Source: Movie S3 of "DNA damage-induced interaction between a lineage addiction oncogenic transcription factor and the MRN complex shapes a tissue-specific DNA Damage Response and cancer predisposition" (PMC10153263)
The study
The authors use human cell lines, including melanoma cells, to ask whether MITF, a transcription factor of the melanocyte lineage, has a role in the response to DNA damage, including any effect on the MRN complex (MRE11, RAD50, NBS1), which acts early in double-strand break repair.

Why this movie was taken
It is one of three movies, one per MRN component. Live U2-OS cells, which lack endogenous MITF, express GFP-tagged RAD50 (green) with an empty vector (left, labelled RAD50) or with HA-MITF (right, labelled RAD50+MITF); MITF itself is not visible. Cells were pre-sensitised with Hoechst, then a 750 nm near-infrared laser damaged DNA along a line in the nucleus (laser microirradiation), under a confocal microscope with a 63x objective. The printed clock, apparently min:s, runs from -00:03 to 01:36 over 100 frames, about 1 s apart; negative times are presumably before irradiation. No scale bar is given.

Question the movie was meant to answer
Does the distribution of GFP-RAD50 change after laser microirradiation, where and how soon, and does it differ between cells without and with MITF?

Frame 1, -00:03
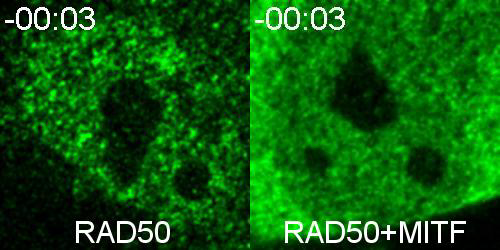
RAD50 is an SMC-like ATPase that works with MRE11, a nuclease, and NBS1, an adaptor, as the MRN complex. From other work, MRN binds double-strand break ends, tethers them, helps activate the kinase ATM and starts end resection; NBS1 bound to phosphorylated MDC1 holds more of it on the flanking chromatin. A mobile nuclear pool can therefore reach new damage quickly and concentrate there as binding slows its exchange. The laser will test this by breaking Hoechst-sensitised DNA along a line, and comparing the two cells asks whether MITF alters that recruitment.

At -00:03, presumably before irradiation, both nuclei hold GFP-RAD50 throughout the nucleoplasm, with no line of enrichment. RAD50 is depleted from rounded or irregular compartments, almost certainly nucleoli: two in the control nucleus and three in the MITF nucleus. The control's nucleus is brighter than its cytoplasm, but in the MITF cell the brighter flanks are cytoplasm, holding more RAD50 than the nucleus, and the sharp lower limit is the cell margin. Because NBS1 is needed to bring MRE11 and RAD50 into the nucleus (PMC4693261), over-expressed RAD50 without enough partners may stay outside.

The control's coarse grain suggests few molecules, so most of its specks are probably detection noise, except perhaps a larger bright patch near the large nucleolus. The MITF cell probably contains more GFP-RAD50, though an effect of MITF cannot be excluded from one cell. Recruitment should thus be judged against each nucleus's own baseline.

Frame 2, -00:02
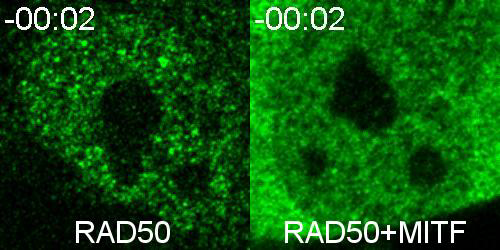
RAD50 remains in its resting distribution in both nuclei, spread through the nucleoplasm and depleted from the same nucleoli, with no linear enrichment, as expected if the laser has not yet cut the DNA. The nucleoli hold their positions, so neither nucleus drifts noticeably, and a line appearing later could be read as recruitment rather than movement.

Most bright specks in the control nucleus rearrange within this one second, which supports the earlier reading of detection noise from a sparse GFP-RAD50 pool. One bright patch near the large nucleolus stays in place at about twice the level of its surroundings, so it is probably a real accumulation. MRN at spontaneous damage could produce it; so could a PML body with telomeric DNA, because U2-OS cells maintain telomeres by recombination and such bodies contain MRE11, RAD50 and NBS1 (PMC3039646). The smaller control nucleolus is harder to make out against this grain, without clear evidence that RAD50 has entered it. The MITF cell keeps its smoother signal and its brighter cytoplasm, so the difference between the cells precedes any visible damage response.

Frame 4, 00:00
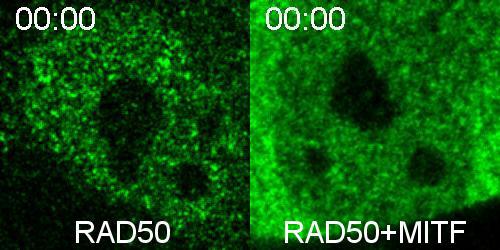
Neither nucleus has visibly gathered RAD50 along a line by clock zero. The label presumably marks irradiation, but the frame does not show whether the laser has already fired: there is no linear enrichment and no clear bleached stripe. If the DNA has just been cut, this is unsurprising: RAD50 must first diffuse to the broken ends, and enough must be retained there to stand out above the free pool.

The smaller control nucleolus is distinct again, so its blurring two seconds earlier was grain and RAD50 had not entered it. The bright patch beside the large nucleolus has kept its place and brightness since -00:03 while the surrounding specks changed, so it is a real, pre-existing accumulation of RAD50; having preceded time zero, it should not be counted as laser-induced recruitment. In the MITF cell RAD50 is unchanged, less abundant in the nucleus than in the cytoplasm on either side.

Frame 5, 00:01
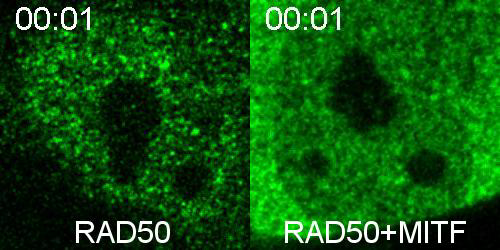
RAD50 is probably already starting to collect on damaged chromatin in the control nucleus one second after clock zero. Signal along a line passing beside the large nucleolus is about 40% above the nucleoplasm flanking it, whereas the two were equal in every frame up to zero. The rise is spread through coarse grain, so it does not yet look like a line, and a single frame could mislead. If it is real, MRN is being captured at DNA ends almost as soon as they form, and the laser fired close to clock zero. No bleached stripe marks its path.

The MITF nucleus shows no change beyond its usual fluctuation. A rise as small as the expected first second of recruitment would be hard to see there, so no MITF-dependent difference can be judged.

The control's bright patch beside its large nucleolus lies in the same track and is unchanged, while most surrounding specks have rearranged. RAD50 remains depleted from the nucleoli in both cells.

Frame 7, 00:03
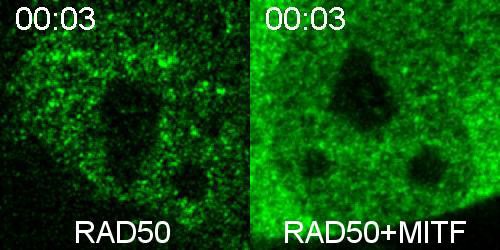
RAD50 is now gathering along a track in both nuclei, three seconds after clock zero. In the control the nucleoplasm beside the large nucleolus has stayed raised since 00:01, at about 1.6 times its flanks, and is just visible as a broken, grainy band. Lasting through three seconds of changing grain makes recruitment likely. MRN is probably being captured at new DNA ends while diffusion brings more from the free pool.

With MITF, RAD50 has risen in the nucleoplasm between the large nucleolus and the two smaller ones, by about a quarter over its flanks, while the rest of the nucleus has not brightened. This is faint and has no sharp edges, but exceeds the fluctuation seen before zero. Recruitment has therefore begun within three seconds with MITF too, and the smaller relative rise against its abundant free pool explains why it is harder to see. The control's pre-existing patch keeps its brightness within the forming band. RAD50 remains depleted from the nucleoli.

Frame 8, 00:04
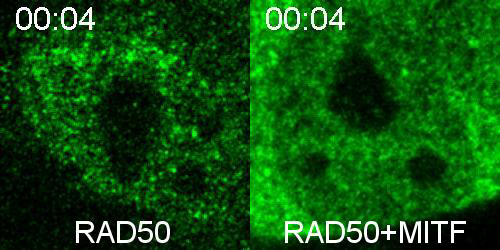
RAD50 recruitment continues faintly in both nuclei four seconds after clock zero. In the control, a grainy band beside the large nucleolus holds its place while individual specks within it rearrange. Persistence through that turnover is what separates binding from noise, and it suggests that MRN is being retained on chromatin the laser has damaged. The pre-existing patch lies within the track and is still about as bright as before zero, so the new signal is the rest of the band.

In the MITF nucleus, the nucleoplasm between the large nucleolus and the two smaller ones stays about a quarter brighter than its flanks. It has indistinct edges and is dimmer than the cytoplasm on either side of the nucleus, but the cytoplasm holds a separate pool and is not the right comparison. The nucleoli keep their places and still exclude most RAD50, so neither movement nor a general loss of nuclear organisation is producing the bands. Both cells have begun to respond within the same few seconds; the control shows the larger gain relative to its free pool.

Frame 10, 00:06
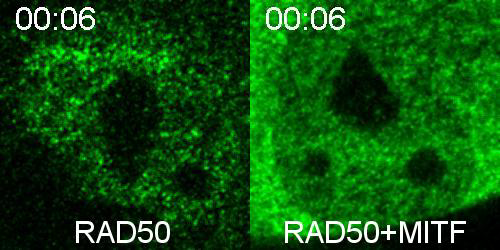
RAD50 keeps building up on damaged chromatin in both nuclei. In the control, a broken, grainy band now clearly crosses the nucleoplasm beside the large nucleolus, at almost 1.8 times its flanks, and it has held that place since the first seconds while specks within it rearranged. MRN is probably being captured at DNA ends and briefly retained, with diffusion delivering more from the free pool. The nucleoplasm on the other side of the nucleolus has dimmed since zero, which bleaching or depletion of the free pool could each cause.

The MITF nucleus shows a matching but fainter zone between its nucleoli, nearly 30% above its flanks. It is easily overlooked because the smooth, abundant free pool leaves little contrast. A visible lag with MITF is therefore not the same as slower recruitment: both bands began within about three seconds, and the present difference is in how far each rises above its own nucleoplasm.

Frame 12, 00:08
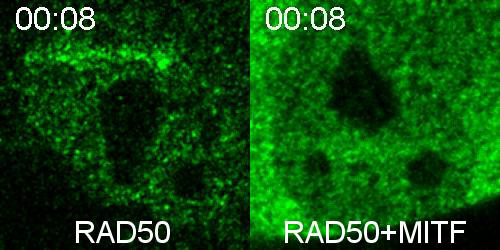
RAD50 is now concentrated along a line of chromatin in the control nucleus, which is strong evidence that the laser cut DNA there. The grainy band beside the large nucleolus has become a narrow, nearly continuous line at about twice its flanks. MRN is probably being captured at broken ends faster than it leaves. The brightest spot, toward the end past the nucleolus, is the patch that was there before irradiation; it has not brightened, so it is not evidence of stronger recruitment at that point. The surrounding nucleoplasm is dimmer, which could reflect depletion of a sparse pool, though bleaching is not excluded.

In the MITF nucleus, RAD50 is raised by about a third in a broad zone between the large nucleolus and the smaller ones, and it has grown in step with the control since the first seconds. The line looks more distinct without MITF because it is narrower and gains more relative to its free pool, and not because recruitment started earlier by more than a second or two.

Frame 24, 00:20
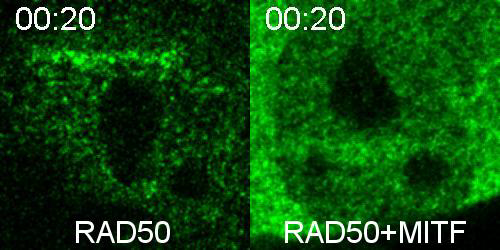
RAD50 recruitment slows toward a plateau in both nuclei between 00:08 and 00:20. The control line gains a little more until about 00:15 and then levels off, reaching about 2.4 times its flanks, partly because the nucleoplasm around it dims. With MITF, the zone has become an evident broad band between the large nucleolus and the two smaller ones, about 1.5 times its flanks and roughly twice as wide as the control line.

Both rises follow nearly the same course, with a time constant near six seconds, so MRN binding and release are probably approaching balance at similar rates in the two cells. MITF therefore has not delayed recruitment visibly; what differs is the smaller gain relative to the free pool, which weaker retention or a larger pool of unbound RAD50 could each give.

The nuclear outline in the MITF cell stands out more sharply against its brighter cytoplasm, because nuclear RAD50 has dimmed by about a fifth and the cytoplasm by less than a tenth. Bleaching of a confined nuclear pool, plus some capture at the damage, would do this; rapid RAD50 export seems less likely.

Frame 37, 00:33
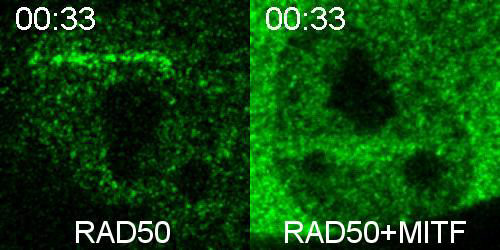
RAD50 stays bound along the damaged chromatin in both nuclei from 00:20 to 00:33, with little further build-up in either. In the MITF nucleus the band runs straight between the large nucleolus and the two smaller ones, holding its place while the grain within it changes. It stays about 1.5 times its flanks, so recruitment with MITF is secure though its relative contrast remains weaker than in the control.

The control line keeps its position and length. Its contrast rises to about 2.6 times its flanks mainly because the surrounding nucleoplasm has dimmed to about half its starting level, and only slightly because the line itself gains. Bleaching of free RAD50 probably explains much of that, with capture at the line adding some.

The cytoplasm of the MITF cell still outshines its nucleus. Excess subunit may lack MRE11 and NBS1 partners, and out-of-focus cytoplasmic signal could lower the band's contrast without any MITF effect on binding.

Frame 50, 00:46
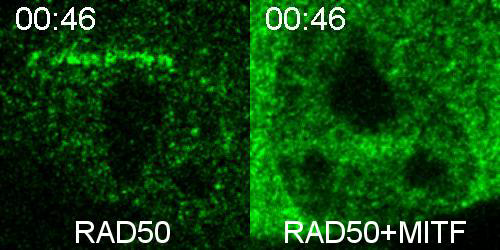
RAD50 remains concentrated on damaged chromatin in both nuclei from 00:33 to 00:46, with no clear further build-up in either. The control line keeps its place, length and strong contrast, so MRN release is probably still matched by new binding. A stable line doesn't show that the same molecules stay bound. Nor does it widen, so any spread of MRN along flanking chromatin is too small to resolve here. Although its grain flickers, the brighter and weaker stretches along the line keep their positions when averaged over several seconds, so binding along the track is genuinely uneven.

With MITF, the band between the large nucleolus and the two smaller ones persists at about 1.5 to 1.6 times its flanks. It sometimes looks like a narrow stripe and sometimes more diffuse, but its strength stays within its usual fluctuation. The lower contrast fits weaker net retention with MITF, yet the abundant unbound RAD50 or a broader damage track could produce the same picture.

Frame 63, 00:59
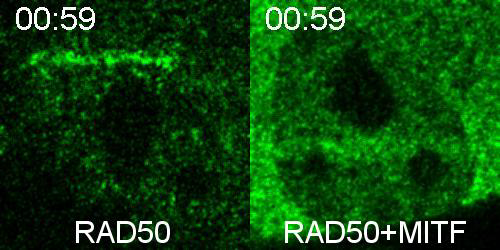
RAD50 recruitment has reached a plateau in both nuclei, and the damaged chromatin holds about as much of it at 00:59 as at 00:46. The control line keeps its place, length and narrow width, and MRN still shows no resolvable spread into neighbouring chromatin. Its main gaps and bright stretches stay in the same places once the grain is averaged out, so they reflect the track itself. Less chromatin, fewer breaks or less binding at those points could each leave a gap, and RAD50 alone cannot tell these apart.

With MITF, RAD50 stays raised in the band between the large nucleolus and the two smaller ones. Its brightest part shifts from beneath the large nucleolus toward one small nucleolus by 00:59, which is within its usual flicker. The band rose as early as the control's and has not gained on it in relative contrast, so a delay that later catches up is not the explanation. Weaker net retention with MITF remains possible, but so does masking by unbound RAD50 or out-of-focus cytoplasmic signal. The cytoplasm still outshines this nucleus, with no sign that its RAD50 is moving in.

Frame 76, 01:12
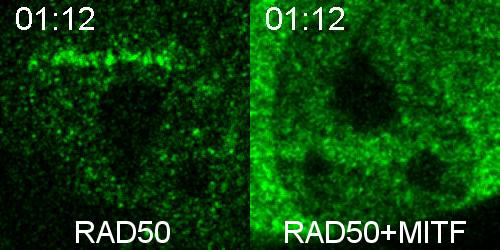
RAD50 stays at its plateau on the damaged chromatin in both nuclei, with neither further build-up nor release from 00:59 to 01:12. The control line keeps its place and length, and although it looks slightly thicker and more broken at 01:12, it was narrow two seconds earlier, so this isn't evidence of spread along flanking chromatin. Continued occupancy more than a minute after the presumed cut is expected: in other work, breaks are usually repaired over many minutes to hours, leaving DNA ends and phosphorylated MDC1 to keep recapturing MRN.

With MITF, the band between the large nucleolus and the two smaller ones persists as its grain changes, extending toward the nuclear edge beside one small nucleolus. MITF has therefore not made RAD50 binding visibly short-lived, and any effect more likely lies in how much accumulates. That remains unresolved, because the band is still broader and weaker than the control line against a brighter unbound pool.

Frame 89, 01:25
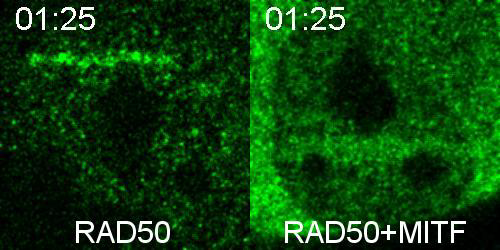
RAD50 remains at its plateau on the damaged chromatin in both nuclei from 01:12 to 01:25, without clear gain, loss or spread. The control line keeps its place and length, with its brighter stretches largely where they were beneath the flickering grain, and the thicker, broken look at 01:12 did not persist. MRN binding and release are probably still balanced. Retained RAD50 does not measure repair, so this leaves open how many breaks have been mended.

With MITF, the RAD50 band looks distinct at 01:19 and 01:21, then more diffuse at 01:25, within its earlier flicker. It runs nearly straight across the whole nucleus, passing beside both small nucleoli, and stops at the nuclear border with no continuation in the cytoplasm. That fits chromatin cut along a laser track better than nucleoplasm merely framed by nucleoli. Its lower relative contrast has now lasted more than a minute; weaker net retention remains possible, but bright unbound RAD50 or a broader damage track could still account for it.

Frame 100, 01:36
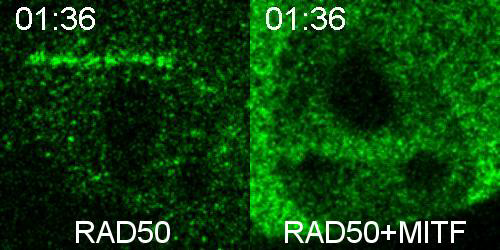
RAD50 ends the movie still held on the damaged chromatin in both nuclei, with no clear gain or loss from 01:25 to 01:36. The control line keeps its narrow width and still spans the nucleus almost from edge to edge, so RAD50 has not visibly spread sideways beyond the chromatin that first recruited it. Continued exchange at a steady level probably explains this, though long-lived binding would look the same without photobleaching data. In other U2-OS cells, tagged MRE11 also stays at laser damage beyond 100 seconds (PMC8495703).

With MITF, the band remains broad and its strength is steady at about 1.7 times its flanks, beneath frame-to-frame flicker; the control line ends at about three times. In this pair, then, RAD50 reaches damage within seconds and at a similar rate with or without MITF, but is less enriched over its own free pool with it. MITF could reduce net retention on chromatin, but unequal RAD50 expression, a wider track and bright cytoplasm prevent one pair of cells from settling that.

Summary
RAD50 works with MRE11 and NBS1 as the MRN complex. In other work, MRN binds and tethers broken DNA ends, helps activate ATM, and is held on flanking chromatin through NBS1 and MDC1. A mobile pool can therefore concentrate at new damage when binding outpaces release.

From -00:03 to 00:00, RAD50 filled the nucleoplasm of both cells without a line and was depleted from nucleoli. In the control, signal along a track beside the large nucleolus rose from 00:01 and was a distinct narrow line by 00:08. With MITF, a broader band between the nucleoli rose from 00:02 to 00:03 and was evident to the eye by about 00:20. Both rises slowed with a time constant near six seconds and had levelled off by about 00:15 to 00:20; the bands then kept their place to 01:36 while the surrounding nucleoplasm dimmed. The control line stayed narrow, with gaps and bright stretches in lasting positions. The plateaus fit balanced MRN binding and release, although stable binding would look the same. Neither band dispersed, but this does not tell us whether breaks were repaired.

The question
Yes, RAD50 redistributes within one to three seconds of clock zero, along a line that crosses each nucleus. MITF neither abolishes nor visibly delays it in this pair. What differs is enrichment over each cell's own free pool: about 2.6 times by 00:33 and three times at the end in the control, against 1.5 and 1.7 times with MITF, in a band about twice as wide. Part of the later rise in contrast is dimming of the free pool.

The movie only partly answers whether MITF changes recruitment. Weaker net retention is plausible, and in the companion MRE11 and NBS1 pairs the line also stands out less with MITF. In the NBS1 pair the MITF cell has the grainier signal, so a brighter pool is a less ready explanation there. Still, one cell per condition, unequal GFP-RAD50 levels and bright cytoplasm prevent attribution to MITF.

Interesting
First, GFP-RAD50 is more abundant in the MITF cell's cytoplasm than in its nucleus from the first frame. RAD50 needs NBS1 to enter the nucleus (PMC4693261), so excess RAD50 may lack partners, or MITF may alter its localisation. The coarser grain of the control suggests that its display is amplified and that it contains several-fold less GFP-RAD50. If the cells were imaged alike, which is unknown, the amount captured per area could be similar in both, and limited binding sites could explain the lower relative enrichment with MITF. Matched expression, calibrated imaging and MRE11/NBS1 co-expression would test this.

Second, nuclear RAD50 dims by about 60% in the control and 40% with MITF by the end, but cytoplasmic RAD50 by only about 30% and 12%. Signal gathered on the control line is only about a sixth of that lost from the nucleus in this section, so capture alone is unlikely to explain it. Bleaching of a confined nuclear pool, refilled slowly from the cytoplasm, is more likely but unproven. Unirradiated cells imaged identically, plus FRAP of nucleus and line, would test it.

Third, a bright patch in the control nucleus precedes the damage, lies within the later track and keeps its place. It does not brighten as the line forms, although it is near the top of the display range and a gain could be hidden. It is a real RAD50 accumulation; spontaneous damage or a telomere-containing PML body, which holds MRE11, RAD50 and NBS1 in cells like U2-OS (PMC3039646), could explain it. Imaging PML, a telomere protein and γH2AX before irradiation would identify it.

